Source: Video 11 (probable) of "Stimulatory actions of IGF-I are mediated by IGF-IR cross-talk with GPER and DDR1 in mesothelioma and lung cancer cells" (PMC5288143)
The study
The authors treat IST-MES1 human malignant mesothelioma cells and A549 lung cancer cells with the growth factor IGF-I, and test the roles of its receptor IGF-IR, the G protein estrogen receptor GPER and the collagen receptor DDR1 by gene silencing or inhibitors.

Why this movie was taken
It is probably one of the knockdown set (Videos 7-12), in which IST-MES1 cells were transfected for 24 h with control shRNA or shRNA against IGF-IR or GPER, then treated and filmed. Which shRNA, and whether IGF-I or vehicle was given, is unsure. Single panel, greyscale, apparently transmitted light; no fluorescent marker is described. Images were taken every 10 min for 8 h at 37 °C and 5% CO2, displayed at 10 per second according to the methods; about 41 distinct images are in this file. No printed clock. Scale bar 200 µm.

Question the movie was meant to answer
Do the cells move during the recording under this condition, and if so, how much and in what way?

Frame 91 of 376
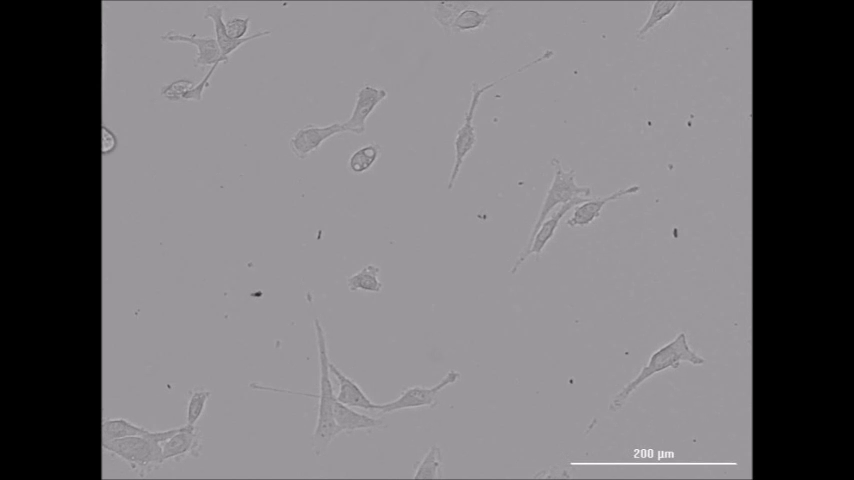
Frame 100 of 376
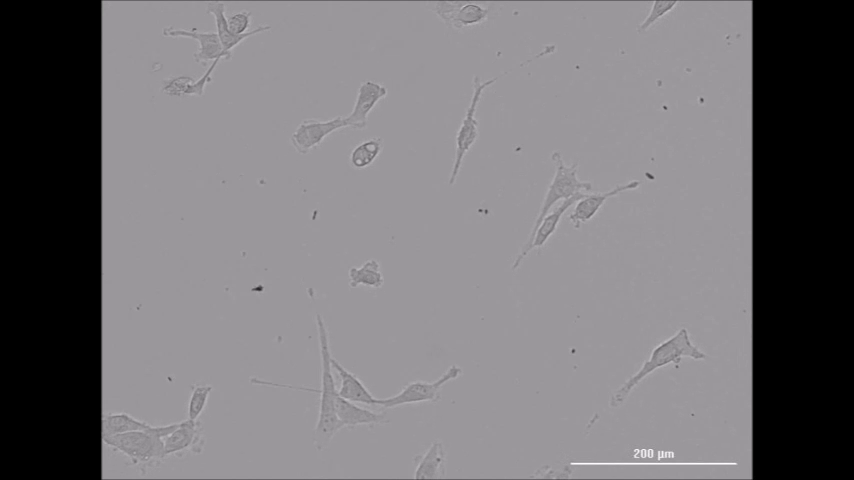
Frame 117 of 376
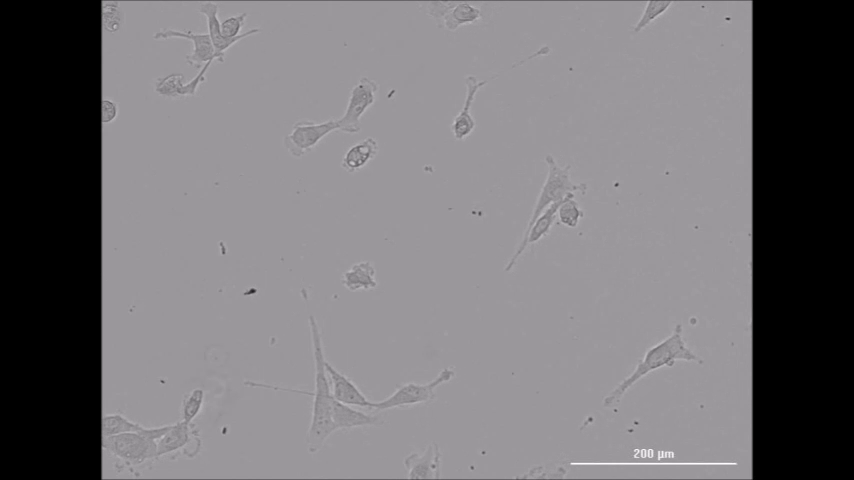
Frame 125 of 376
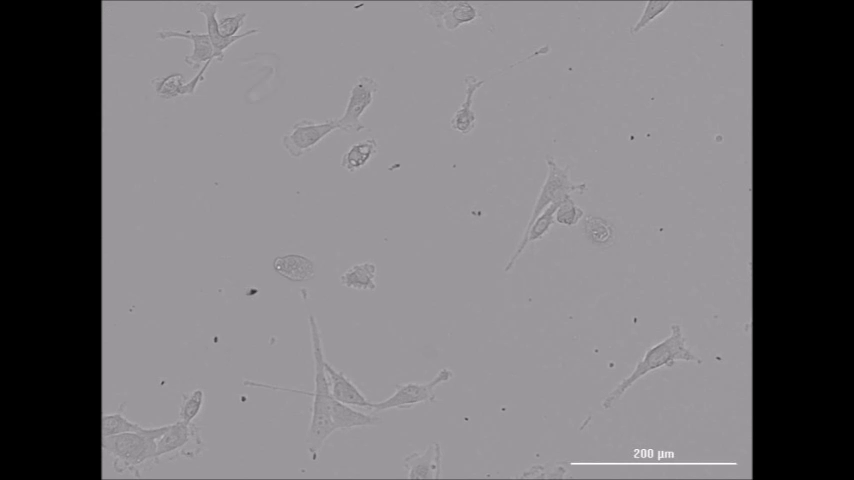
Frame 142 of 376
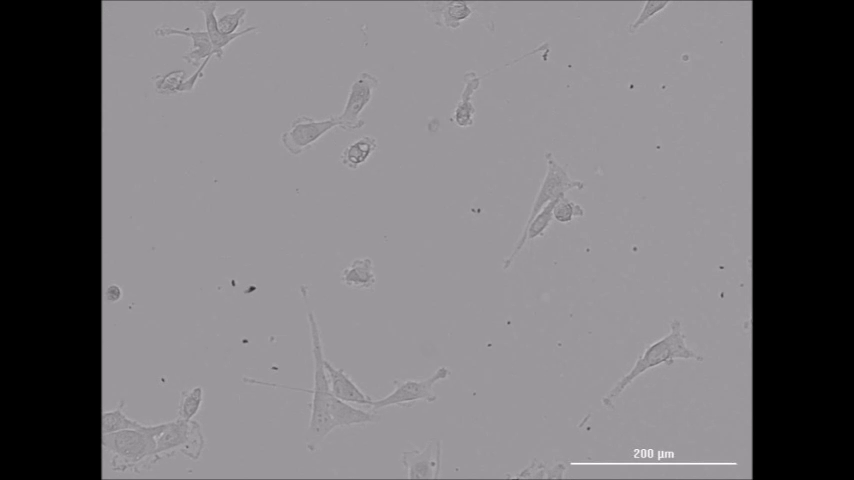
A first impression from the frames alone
Separate cells recoil or open lamellae within one image step. Between frames 113 and 117 the spindle cell loses its lower process and the right-hand cell of the cluster pulls in its long arm. In the same step new thin lamellae or fringes open on the pair, the forked cell, the lower-left group and even the previously smooth vacuolated cell. Most of these cells do not touch, so independent random events are an unlikely explanation. Opposite responses (rear collapse in some cells, edge spreading in others) could come from one brief input acting on cells under different tension, such as a shear or thermal shock, a pH or medium change, addition of vehicle, or a secreted signal. A hidden longer gap between images would also produce it. The spindle cell already looks knobbly at frame 113, so something may have begun slightly earlier. If this is a handling response, much of the motility scored in such movies could be a reaction to the disturbance.

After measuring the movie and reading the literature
Simultaneous cell jump is probably missing images
Six of nine cell regions change sharply between two successive pictures, but the jump is more likely a break in the film, with a few pictures missing, than a shared signal to the cells.

Raw time stamps, which would settle this, are not in the file. The movie shows vehicle-treated mesothelioma cells with GPER silenced, by its title card. Between image 108 (still shown at frame 113) and image 117, the spindle cell loses its lower process and a neighbour in the cluster of three loses its long arm. Six of nine cell regions exceed two robust deviations, mean 3.49, and the shared rank exceeds 99% of circular shifts. The observation is real, with limits. Ruffles, blebs and knobbling were already appearing over preceding images. When the two retracting regions and one crossed by a floating cell are left out, the mean is 2.10 and this step ranks third of 36.

A common signal to the cells does not follow. Comparing all images shows two blocks meeting at this step, with a similarity across it, 0.642, equal to five ordinary steps (0.643). Removing four or five images elsewhere reproduces the score (3.13 or 3.52). Only 37 images are present where 10 min for 8 h implies about 49. One image of the 37, the last, is demonstrably out of order, and its step also looks like a response of the whole field. Field-wide jumps and order faults occur in all four distinct other movies opened, and in each at least one of the two largest jumps touches a misplaced image; the fault-free opening stretches of two have none. How the sequences arose cannot be read from the files; the paper says only that images were processed as a movie.

Several results count against a simple gap. Regions disagree on its length, from less than one step to more than six, and the quieter ones suggest as few as two missing images against the later part. The two retractions exceed what a gap predicts. The sideways shift of the field is weak support, since an earlier shift of 17.9 pixels came with no cell change. The third synchronous step, 293-301, is unexplained.

I hold missing time at about 75%, with the two withdrawals as ordinary events within it (inference). An interruption that also disturbed the dish is possible (12%), a signal at normal spacing less so (8%). Cause and mechanism are untested. The passages read and Figure 9 do not mention the step. Known pulse experiments show that shared inputs can drive edges, but no input is recorded here. Step-by-step speed or synchrony should not be measured from the five movies examined without the raw images.

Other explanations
1. Interrupted acquisition or plate handling giving both a gap and a disturbance: about 0.12. For: lasting field offset, and the two large retractions exceed what a gap predicts (spindle 5.3 against 4.2, cluster 6.1 against 2.2 following or 4.5 early). Against: such offsets occur without cell change (61-75); no log. A disturbance effect is untested.
2. Shared brief input at normal 10 min spacing (shear, cooling, pH, vehicle, secreted signal): about 0.08. For: 6 of 9 regions peak together; unequal response between cells fits a real event better than a pure gap. Against: changes begin several images earlier; 3 of 9 regions show no clear peak; similar steps occur at order faults. Calcium, RhoA and a deliberate pulse are untested.
3. Independent coincidence: about 0.05. For: two retractions plus ordinary ruffling; quiet regions rank only third of 36. Against: circular-shift test.
4. Focus or registration alone: not sufficient; contrast index 1.69 to 1.62 and processes visibly gone. It may add to thin fringes.

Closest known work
PMC4766498 (opened, passages): 30 min PDGF or Y-27632 pulses in a flow chamber evoke robust protrusion or retraction in REF52 fibroblasts. Same: timed edge responses to a shared input. Differs: deliberate pulse; here no input is recorded and missing time suffices for most of the change. Nothing biological is left as new.
PMC12113259 (search abstract only): one RhoA GEF drives protrusion or retraction by its basal level. Same: opposite responses to one input. Differs: optogenetic.
PMC11355451 (search abstract only): stage relocation gives frame jitter and drift. Same: field offset. Differs: not missing images.
A search for a correction of the source paper found none.

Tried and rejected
Floating debris as a clock: it turns over too fast (lag-1 median match 0.12), no answer. Whole-image contrast as a focus test: nothing special at this step. Image count as proof: rejected, since other files hold 42-54 images, some replayed. Sideways field offset as proof of a gap: weakened by step 61-75. A single gap length for all cells: rejected, regions disagree. First registration script failed on a library option.

